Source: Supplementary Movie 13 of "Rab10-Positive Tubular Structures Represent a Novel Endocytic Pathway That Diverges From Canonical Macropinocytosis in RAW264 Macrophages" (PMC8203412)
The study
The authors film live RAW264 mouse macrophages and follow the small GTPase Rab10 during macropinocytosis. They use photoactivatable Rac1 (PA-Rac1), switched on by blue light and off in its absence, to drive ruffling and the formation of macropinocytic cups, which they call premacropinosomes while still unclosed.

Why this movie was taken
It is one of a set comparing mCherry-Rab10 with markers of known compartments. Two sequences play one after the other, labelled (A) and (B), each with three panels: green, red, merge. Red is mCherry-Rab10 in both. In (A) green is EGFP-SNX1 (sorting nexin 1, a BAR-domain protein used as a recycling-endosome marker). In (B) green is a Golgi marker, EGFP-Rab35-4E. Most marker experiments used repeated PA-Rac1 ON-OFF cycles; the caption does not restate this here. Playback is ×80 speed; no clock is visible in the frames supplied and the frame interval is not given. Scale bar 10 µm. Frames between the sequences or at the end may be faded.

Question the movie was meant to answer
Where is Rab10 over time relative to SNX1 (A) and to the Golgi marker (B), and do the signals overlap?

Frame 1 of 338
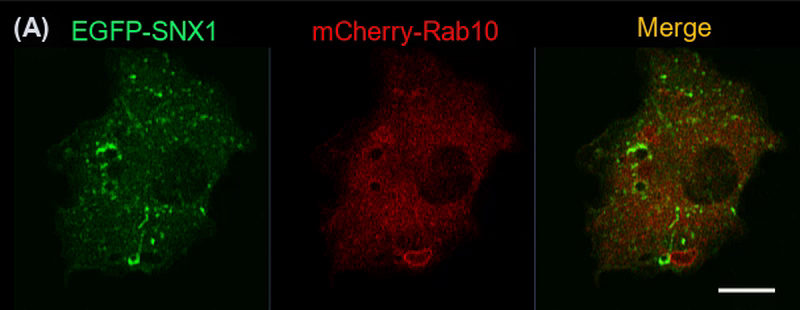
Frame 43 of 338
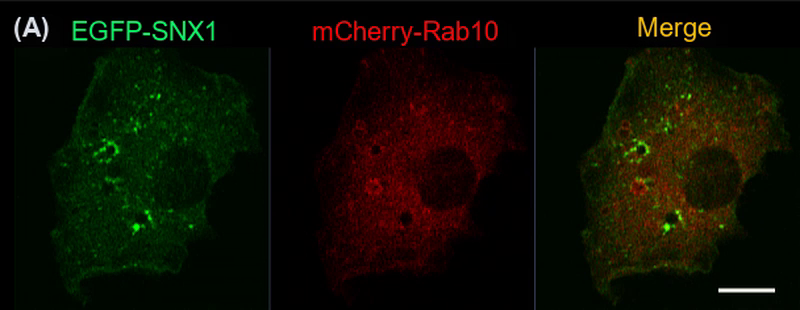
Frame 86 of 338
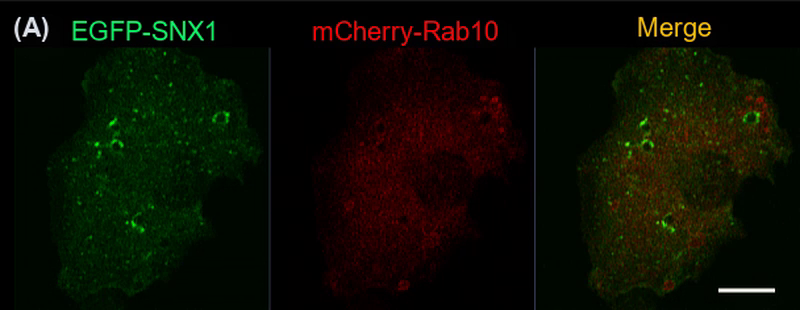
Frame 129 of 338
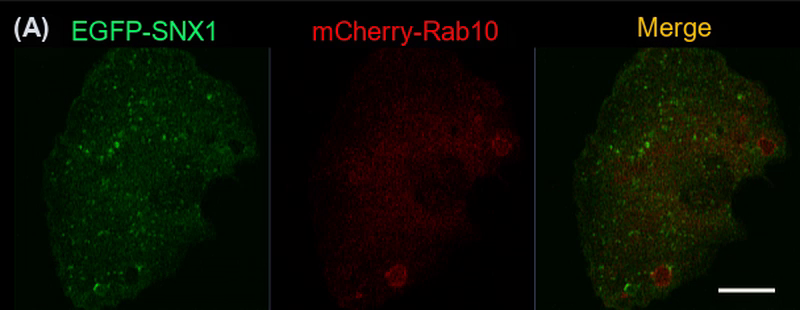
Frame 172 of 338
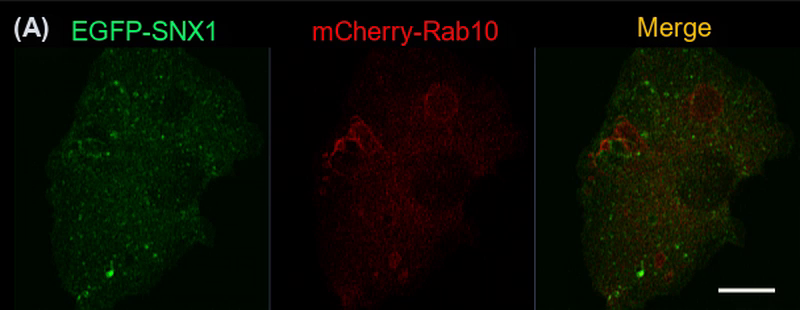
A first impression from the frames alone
One vacuole seems to pass from Rab10 to SNX1, and a fresh Rab10 compartment then appears against it. Seen: around frame 67 Rab10 borders a new cavity at the margin. By 77–86 SNX1 rims the cavity, while Rab10 is confined to small rings beside it. By 96–105 a dense, lobed Rab10 compartment lies against the SNX1 vacuole. Most other Rab10 vacuoles in this cell fade without an SNX1 rim, so this is a minority fate. Established: sorting nexins join sealed macropinosomes as endosomal phosphoinositides appear. Inference: either Rab10 is replaced on one membrane, or the Rab10 part is pinched off as satellites and leaves an SNX1 remnant. In either case the Rab10 route would not be wholly separate from canonical maturation. Two neighbouring vacuoles exchanging places in one optical section could look the same.

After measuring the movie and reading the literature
A vacuole swaps its Rab10 for SNX1
In one living macrophage, the edge of one newly forming vacuole carries Rab10 and then the endosome protein SNX1, with Rab10 left in small bodies beside it, and in another movie two vacuoles picked because they changed show a similar hand-over to Rab5.

A macropinocytic cup that closes should become an early endosome; the source paper argues that Rab10-rich cups instead leave as tubules on a separate route. The first reader noticed a vacuole that seemed to do both in turn.

What could not be tested comes first: there is no z-stack, fluid marker or closure marker, and I did not count all Rab10 vacuoles. The claim covers one clear event in one cell.

The sequence is there. From frame 63 a cavity forms at the margin with a Rab10 border. One dark lumen is followed from about frame 64 to 98 in steps of up to 4.5 pixels, and on to 124. Rim Rab10 is 1.90 times cytosol at frame 68 and 1.11 at 75; SNX1 goes from 0.97 at 70 to 3.75 at 83. Rab10 gathers on the outer side and resolves into small rings; from frame 88 a lobed cluster grows there. The one other Rab10 vacuole tracked for comparison kept Rab10 at 2.26-2.67 and never gained SNX1.

Several measurements speak against a simple exchange. The Rab10 peak lies below the 95% level of random ring fits (2.16), so it rests on ring shape in consecutive images. Rim Rab10 rebounds to 1.28-1.64 after frame 77, and Rab10 and SNX1 correlate positively around the rim. Abutting Rab10 bodies, peaking in the outward sector outside SNX1, may explain this, but do not prove it.

Movie 9 gives the best support: two rings, chosen because they changed colour, gain Rab5a (0.58 to 2.50; 0.93 to 2.98). Rab10 falls from 1.95 to about 1.3 in one, and only from 1.33 to 1.10, later 1.33 again beside another Rab10 body, in the other. Coarse viewing of Movies 10 and 12 showed no hand-over.

The authors anticipate much of this: brief or faint Rab10 cups become macropinosomes, faint ones acquire Rab5, and Figure S1 plots Rab10 loss from one macropinosome. Figure 7's legend calls the marker-bearing macropinosomes Rab10-negative. Figures 1-5 and 8 were not opened. Left as new is one lumen seen with Rab10 and then SNX1; SNX1 on young macropinosomes is known, and searches found no such succession.

I put the hand-over in this event at about 70%: a new case of a known kind. That leftover Rab10 is sorted off as satellites is untested (about 20%); the lobed compartment is probably a new cup cluster. Volumetric imaging with fluid dextran would decide.

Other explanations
1. Two vacuoles exchange places in one section: about 10%. Against: one dark lumen in each image from f64, small steps, partial SNX1 on the same hole at f72-75. For: no z-stack; up to 4.5 px jitter.
2. Rab10 never lay on the lumen but on ruffles or small cups pressed to its outer side: about 20%. For: strongest red is outer and persists there; peak within the null; rebound of rim red. Against: at f67-69 red borders about three quarters of the rim.
3. SNX1 gained by fusion with an SNX1 endosome: not exclusive with the main explanation, about 15%. For: an SNX1 punctum beside the inner side at f69-77 and a tubule at f73-75. Against: SNX1 then fills the whole rim.
4. Display artefact, bleed-through or channel lag: under 5%. Red without green precedes green with little red; panels register.
5. Strong Rab10 vacuoles routinely convert to SNX1: about 5%; the one strong vacuole tracked did not.

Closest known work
Nearest opened: PMC8203412 (source; passages, Figs 6, 7, S1). Same: brief Rab10 before a classical macropinosome, Rab5 gain by faint ones. Left as new: one lumen followed from Rab10 to SNX1, with Rab10 bodies beside it (n=1). PMC2966440 (opened, passages): SNX1 and SNX5 on patches of newly formed macropinosomes within 5 min; the passages read do not mention Rab10. Abstract openings only: PMC2726762 (Rab21 after Rab5 and before Rab7 on RAW264 macropinosomes, an ordered hand-over), PMC8325962 (PI3P and recycling tubules on macropinosomes), PMC2576169 (SNX5 on new macropinosomes in macrophages), PMC7221108 (LRRK2, RAB8, RAB10 on maturing phagosomes). Four Rab10-directed searches gave no paper with Rab10 then SNX1 on one macropinosome. The LRRK2-Rab10 macropinosome paper cited by the source (ref 19) did not come up and was not read, so novelty is limited to what was searched.

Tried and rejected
Rim by ray maximum: noisy (null 95%: SNX1 2.44, Rab10 2.30); by it the Rab10 peak is 1.64, also inside the null. Replaced by a fitted ring. Second candidate f14-36: Rab10 2.98 to 1.09 (f29), SNX1 3.14 (f14) to 1.40 (f27) to 3.14 (f32); not counted, because an SNX1 vacuole touches it throughout and may fuse or slide over it at f27-30. Third area f155-186: several cavities, no single lumen could be followed. The frame-12 reference fit was unreliable before f10. No frame interval, so no seconds are given. 'Minority fate' was not tested by a count.

